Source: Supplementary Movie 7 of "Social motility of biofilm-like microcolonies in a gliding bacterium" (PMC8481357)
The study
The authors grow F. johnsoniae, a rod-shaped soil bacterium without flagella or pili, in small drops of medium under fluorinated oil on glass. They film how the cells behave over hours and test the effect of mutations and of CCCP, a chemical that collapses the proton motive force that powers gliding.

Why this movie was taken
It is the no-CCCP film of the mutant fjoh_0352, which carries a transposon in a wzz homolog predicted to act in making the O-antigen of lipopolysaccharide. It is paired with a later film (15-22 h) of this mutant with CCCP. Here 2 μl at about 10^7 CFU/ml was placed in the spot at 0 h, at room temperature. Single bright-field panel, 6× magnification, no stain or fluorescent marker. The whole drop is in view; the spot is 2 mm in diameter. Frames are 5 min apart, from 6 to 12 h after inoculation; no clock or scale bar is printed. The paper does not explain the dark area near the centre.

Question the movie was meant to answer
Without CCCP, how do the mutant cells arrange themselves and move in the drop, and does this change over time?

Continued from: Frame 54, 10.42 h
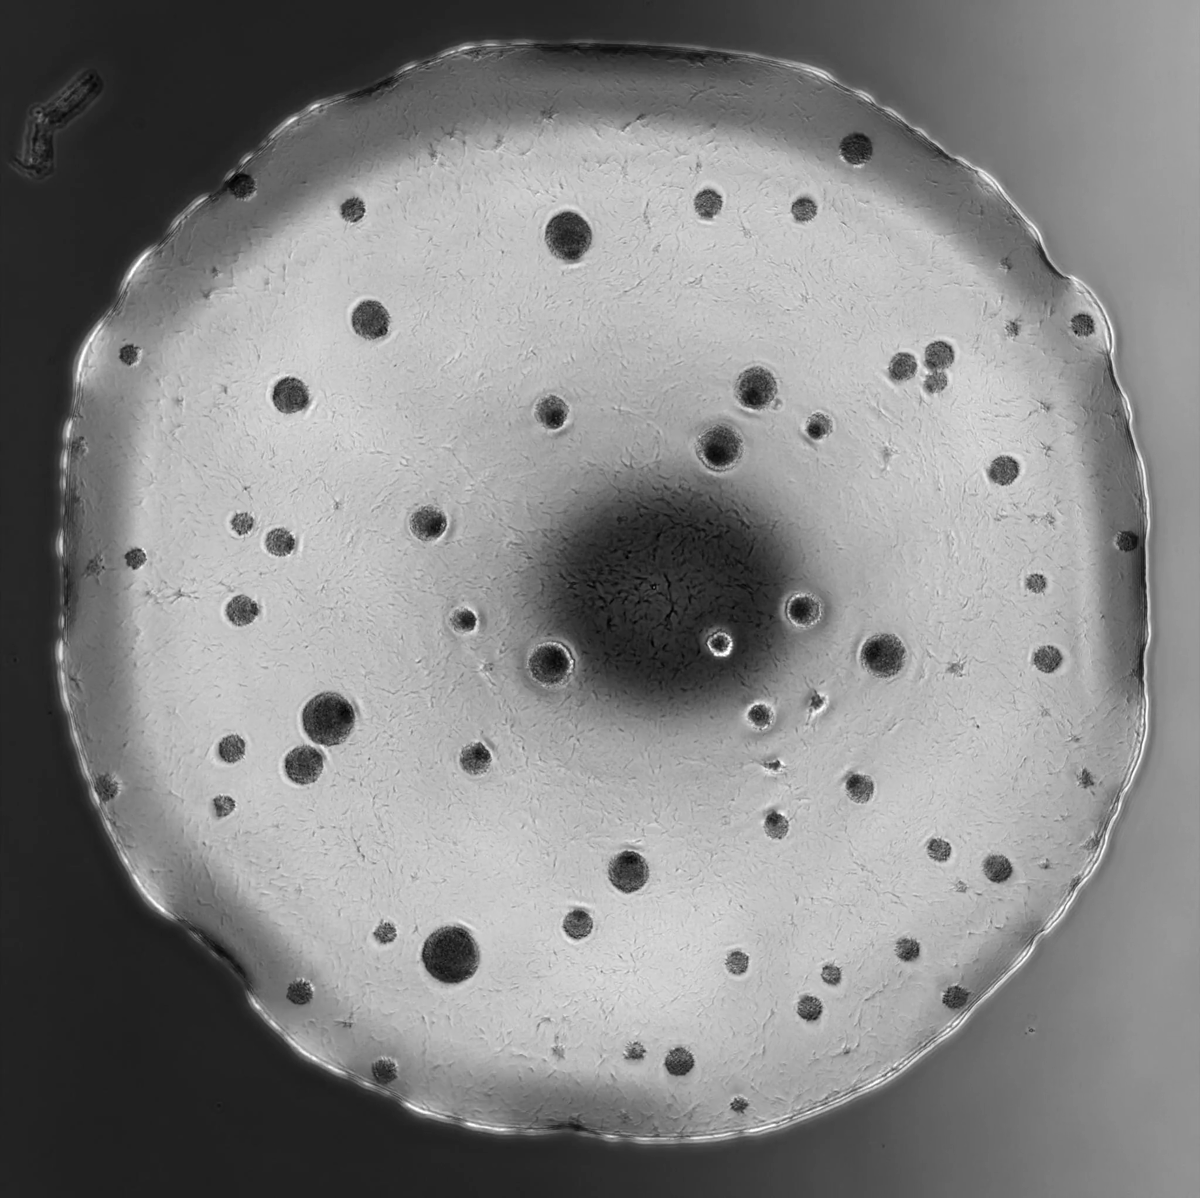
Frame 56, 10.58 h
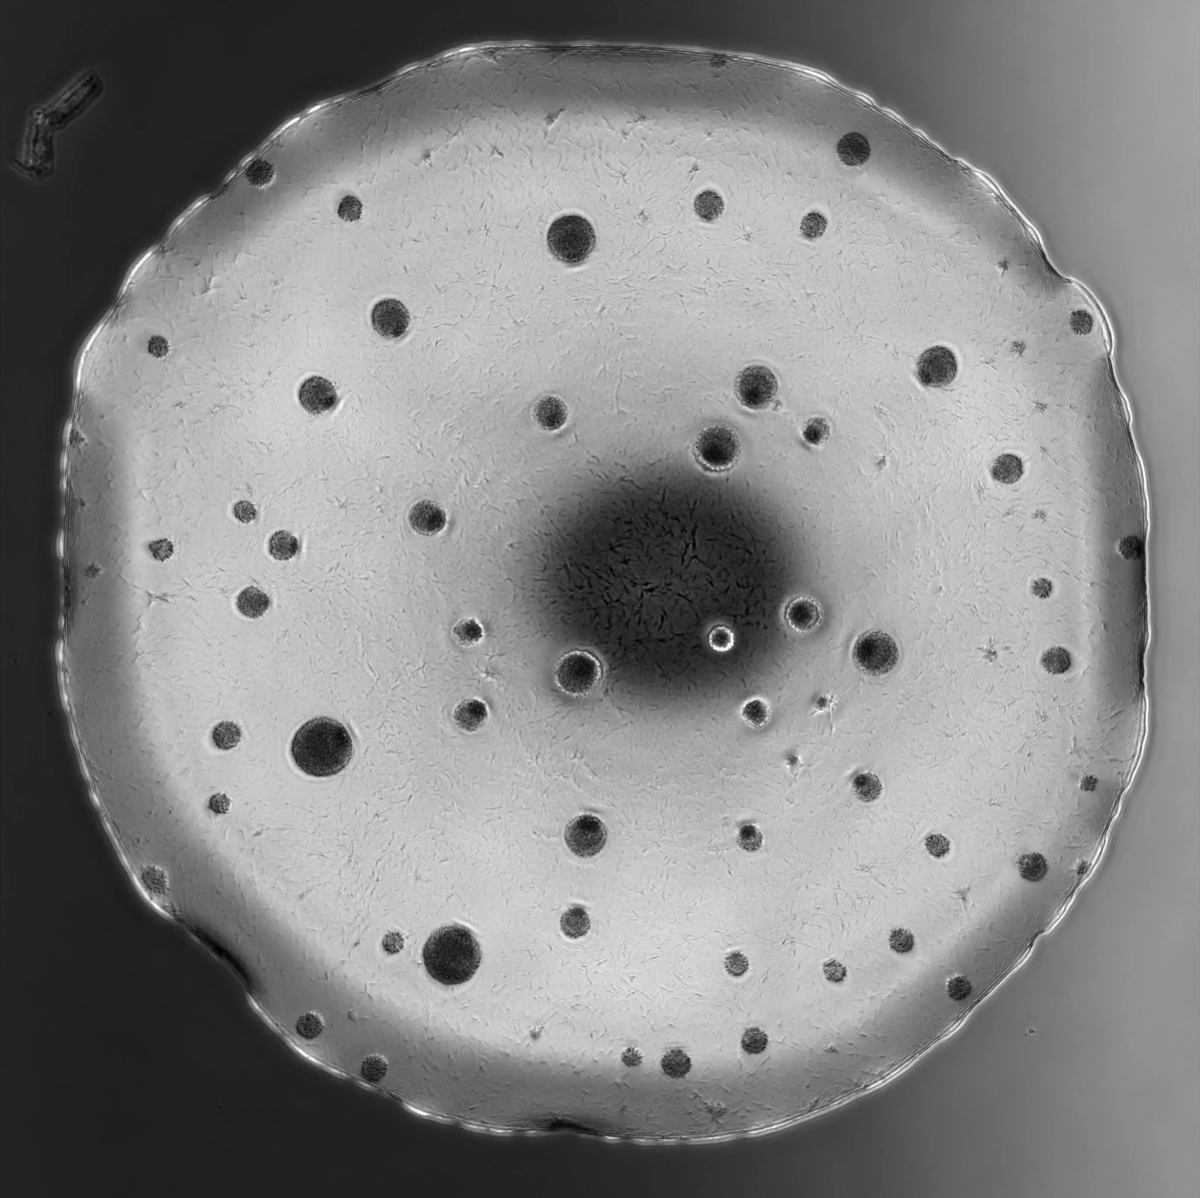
The microcolonies waiting in contact now complete their fusion. By 10.50 h the long-stalled pair has become one round body about 110 µm across, and the trio near the upper right rim has become one about 75 µm across. Both diameters roughly match the summed volumes of their partners treated as spheres, whereas flat discs would have given wider products. The microcolonies are therefore probably three-dimensional balls, and merging accounts for the size jump without much growth or recruitment. Touching without fusing was evidently only a delay, perhaps until adhesins engaged across the boundary.

Close approach still doesn't commit them. Toward the lower right rim, one member of a close pair leaves its nearly stationary neighbour, widening their spacing from about 75 to 195 µm. Another, below the dark centre, shifts about 15 µm, then 90 µm inward in the next step, while the other very large body barely moves. Such uneven travel fits shifting local traction. Small stars and free rods persist.

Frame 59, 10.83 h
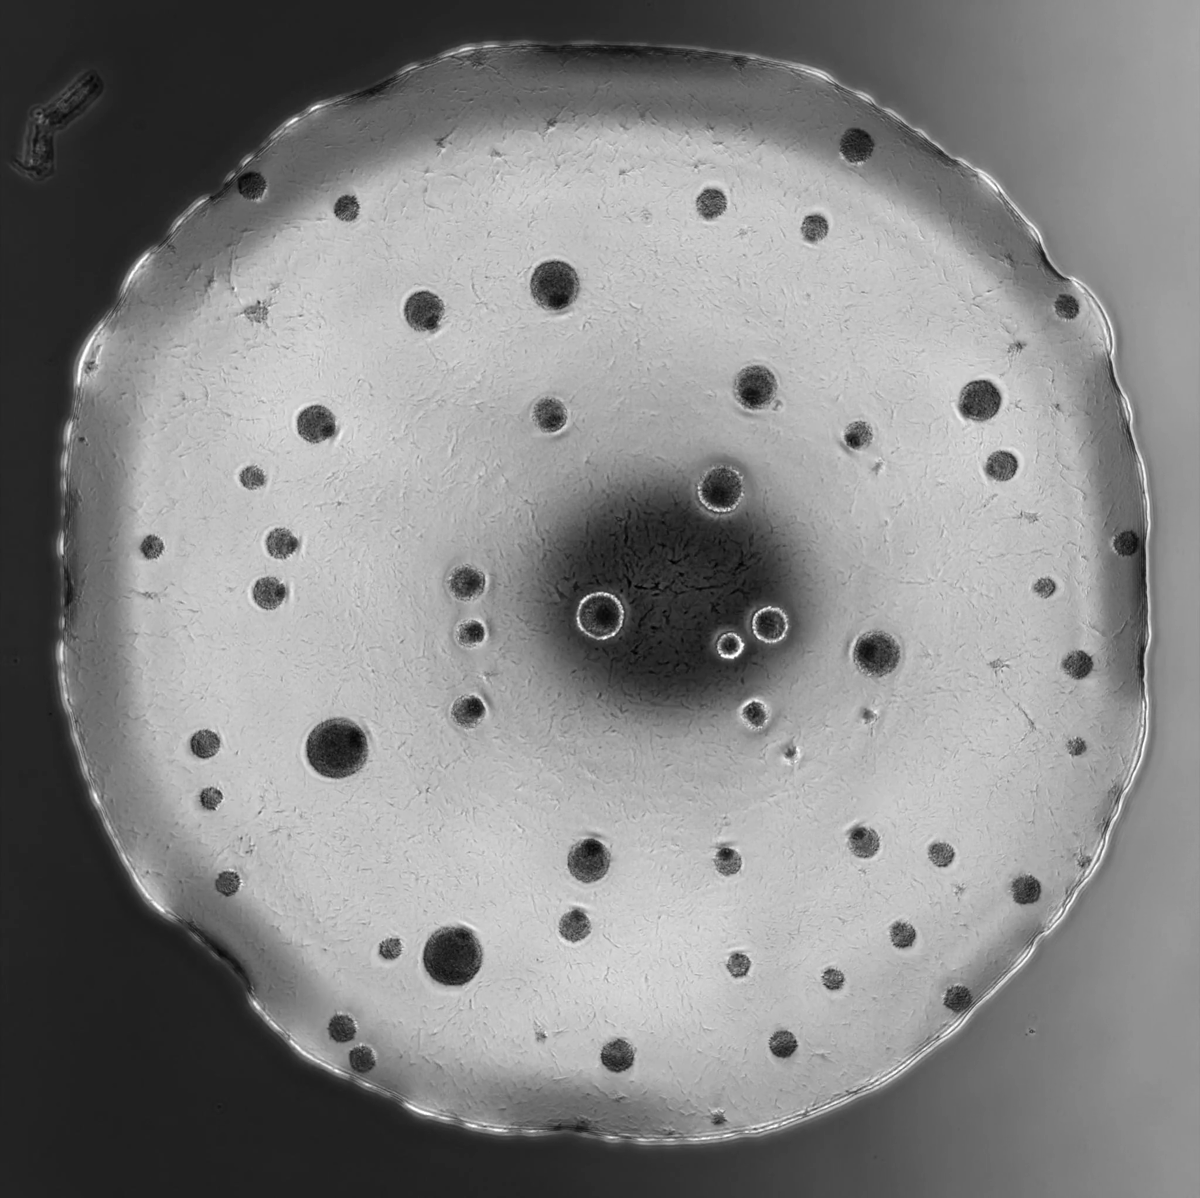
The microcolonies now show that compaction can be undone. Near the upper left rim, what appears to be one small rounded microcolony travels about 190 µm inward in 15 minutes and opens into a ragged star with projecting rods. Toward the lower left rim, another loosens and then tightens into a round body as it moves inward. Stars are therefore not always an early stage, as I first implied. Cell contacts probably break and reform as outer rods grip the glass.

Fusion slows: near the lower rim, a close pair is probably replaced by one body by 10.75 h. Others are approaching, with a lower left rim pair closing from about 140 to 65 µm.

Three bodies move inward onto the dark centre and a large one above it comes about 90 µm inward in the last five minutes, which could reflect a shared pull. However, many bodies barely shift, two small ones move about 60 µm outward, and a large one near the right rim goes about 100 µm, mostly along the rim, so local traction still fits better. The two largest stay near 110 µm, without partners. Free rods are becoming sparser, probably because microcolonies take them in.

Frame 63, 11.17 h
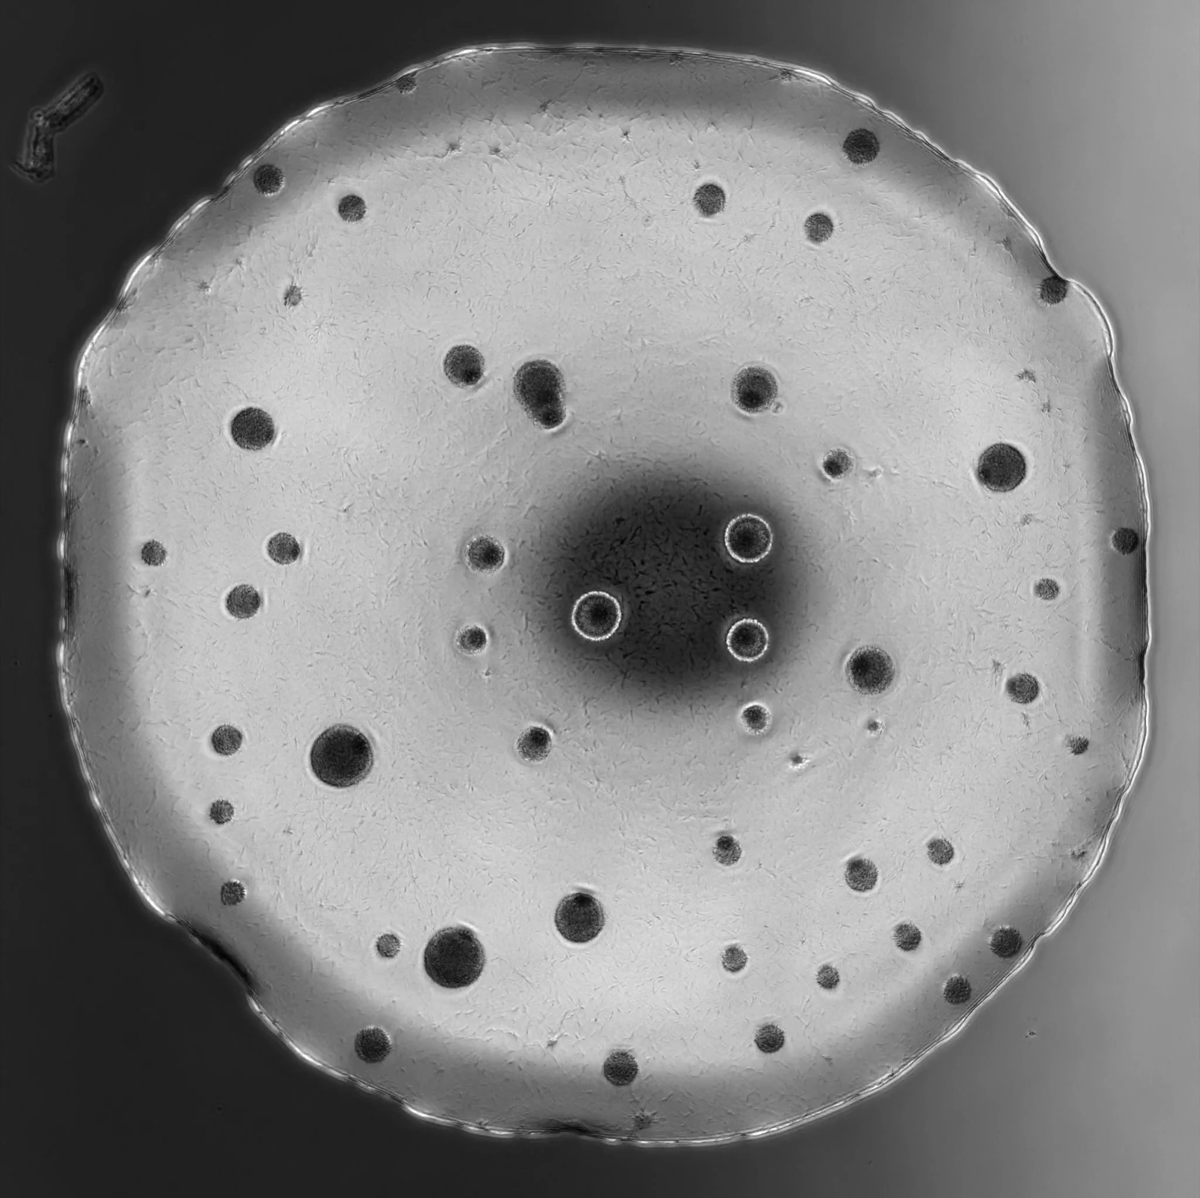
The microcolonies enter another burst of fusion: five close pairs become single rounded bodies, and a sixth is caught midway. The lower left rim and right-hand pairs fuse by 10.92 h, pairs to the left and below the dark centre by 11.00 h, and one inside it by 11.08 h. Above the centre, a large microcolony travels about 180 µm inward into a nearly stationary small one, forming a two-lobed body at 11.17 h whose cells have yet to rearrange.

Contact still doesn't commit them. That large body nearly touches a similar neighbour at 11.08 h, then moves off to the small one, while a pair left of the centre is touching or nearly so at 10.92 h, then separates to about 155 µm. Adhesion probably has to take hold before traction pulls partners apart.

The loosened upper left star briefly tightens, then opens again and looks smaller, perhaps shedding rods. The two largest microcolonies barely move. Free rods persist but are now about a third to two-fifths sparser than at 10.0 h outside the dark centre, so the microcolonies are probably drawing on that supply.

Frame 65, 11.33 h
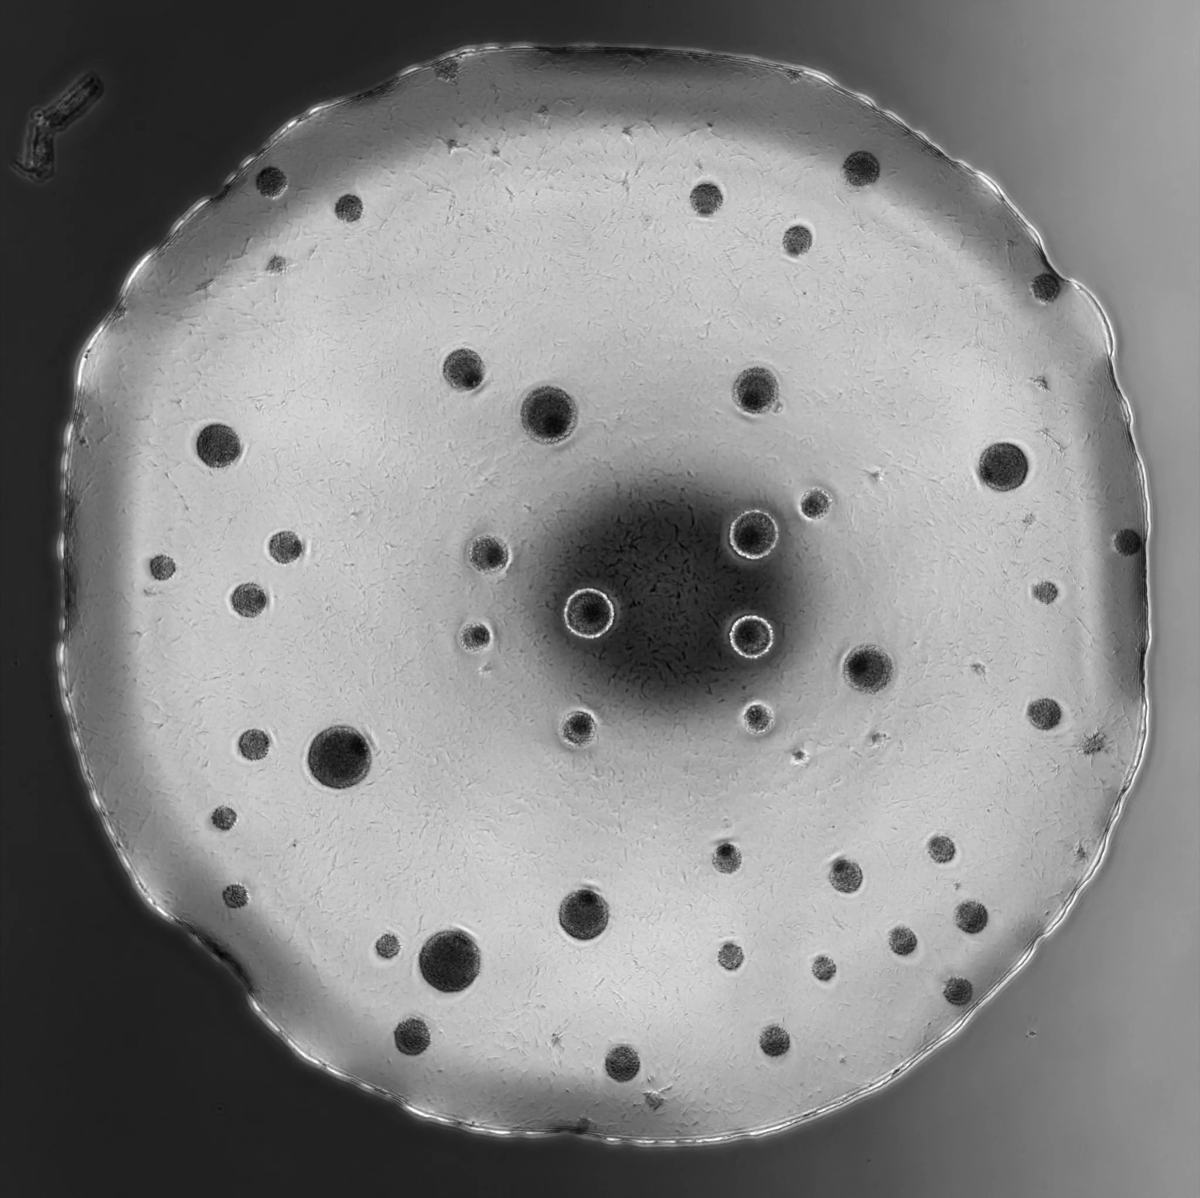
The two-lobed microcolony above the dark centre finishes its fusion: it becomes one round body about 100 µm across by 11.25 h and stays that way. The notch vanishes within five minutes of being seen, again too fast for division and consistent with attached cells sliding past one another. I see no other clear merger, so this is mainly a phase of travel.

The remaining microcolonies still move independently. The cluster below the centre goes about 85 µm inward, while a large one toward the left rim moves about 70 µm outward. Above and to the right of the centre, a small cluster closes on a larger one from about 215 to 130 µm. Both largest bodies barely move, and a small neighbour beside one remains separate.

Cohesion also loosens again: near the right rim, a small compact cluster becomes a ragged star between 11.25 and 11.33 h, probably as outer rods pull on the glass. Opened stars have so far been small ones, perhaps because more of their cells touch the surface. Free rods persist.

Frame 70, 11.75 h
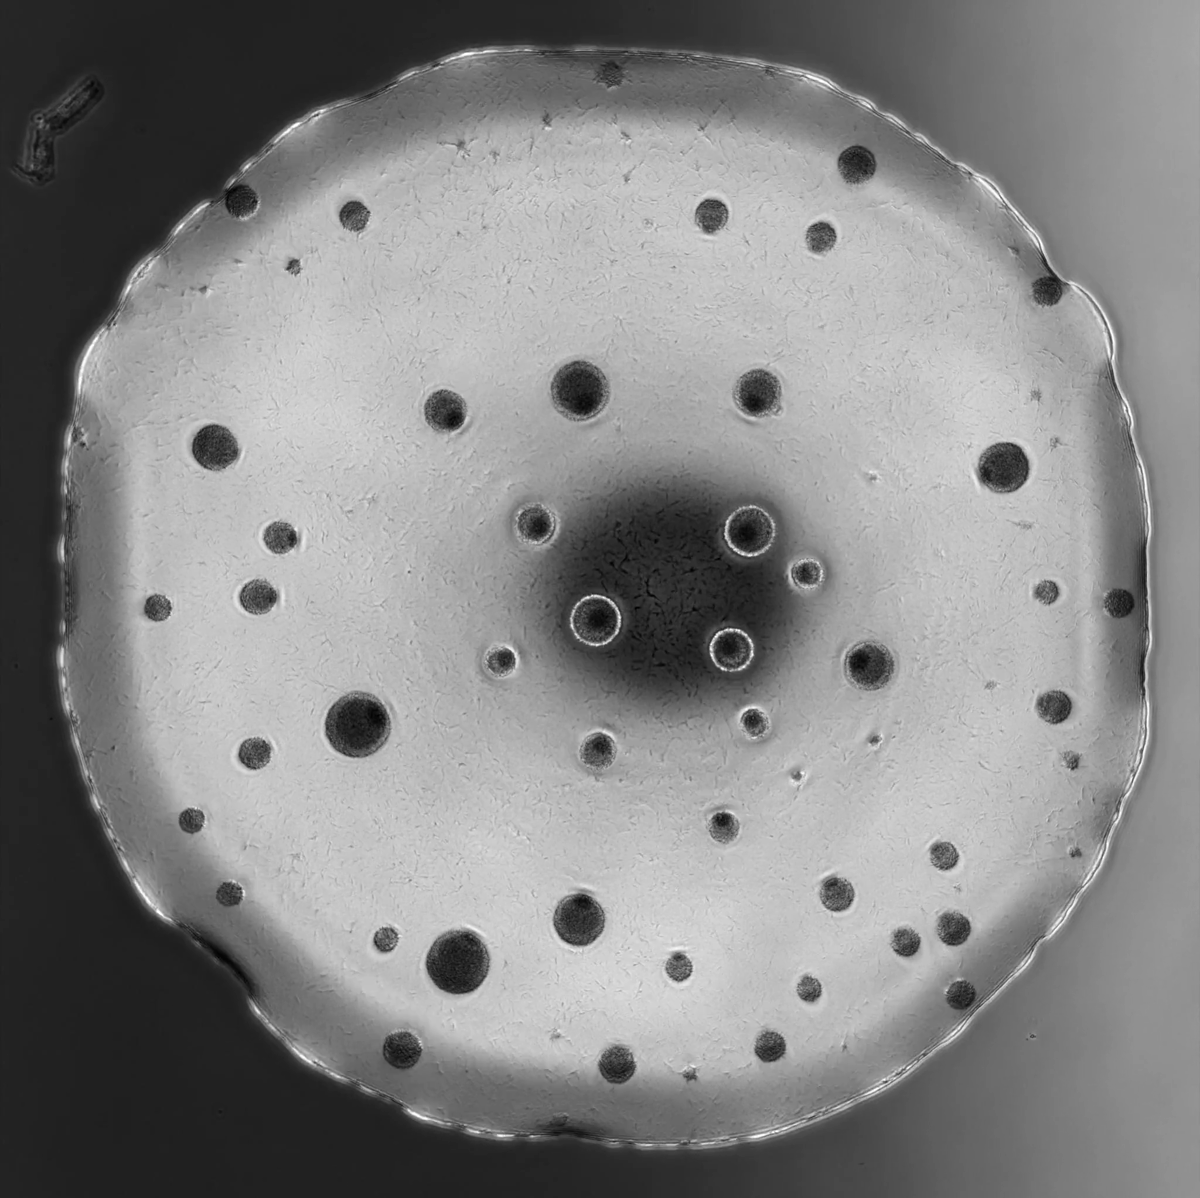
Coarsening has paused: the microcolonies travel, but I see no clear merger among the roughly 45 compact bodies over these 25 minutes. They still grow slowly. Unmerged microcolonies about 45 to 120 µm across mostly widen by some 2 µm, with little dependence on size, as expected if rods are added at the surface rather than by division throughout the ball. Earlier fusions have probably thinned out close partners, making encounters rarer.

Traction still comes in bursts. The largest microcolony left of the dark centre shifts about 95 µm by 11.50 h, slips back slightly, then stays put. Above the centre, one moves about 75 µm in the last five minutes alone while its larger neighbour heads the other way, widening their spacing from about 175 to 250 µm. At the dark area's edge, a small microcolony travels about 125 µm past a larger one without joining it, whereas a lower right pair closes from about 135 to 95 µm.

The star near the right rim tightens by 11.42 h and opens again at 11.67 h, supporting reversible cohesion. A ragged microcolony travels more than 200 µm along the upper rim from 11.42 h, which makes it plain only as it leaves the shaded edge. Free rods persist.

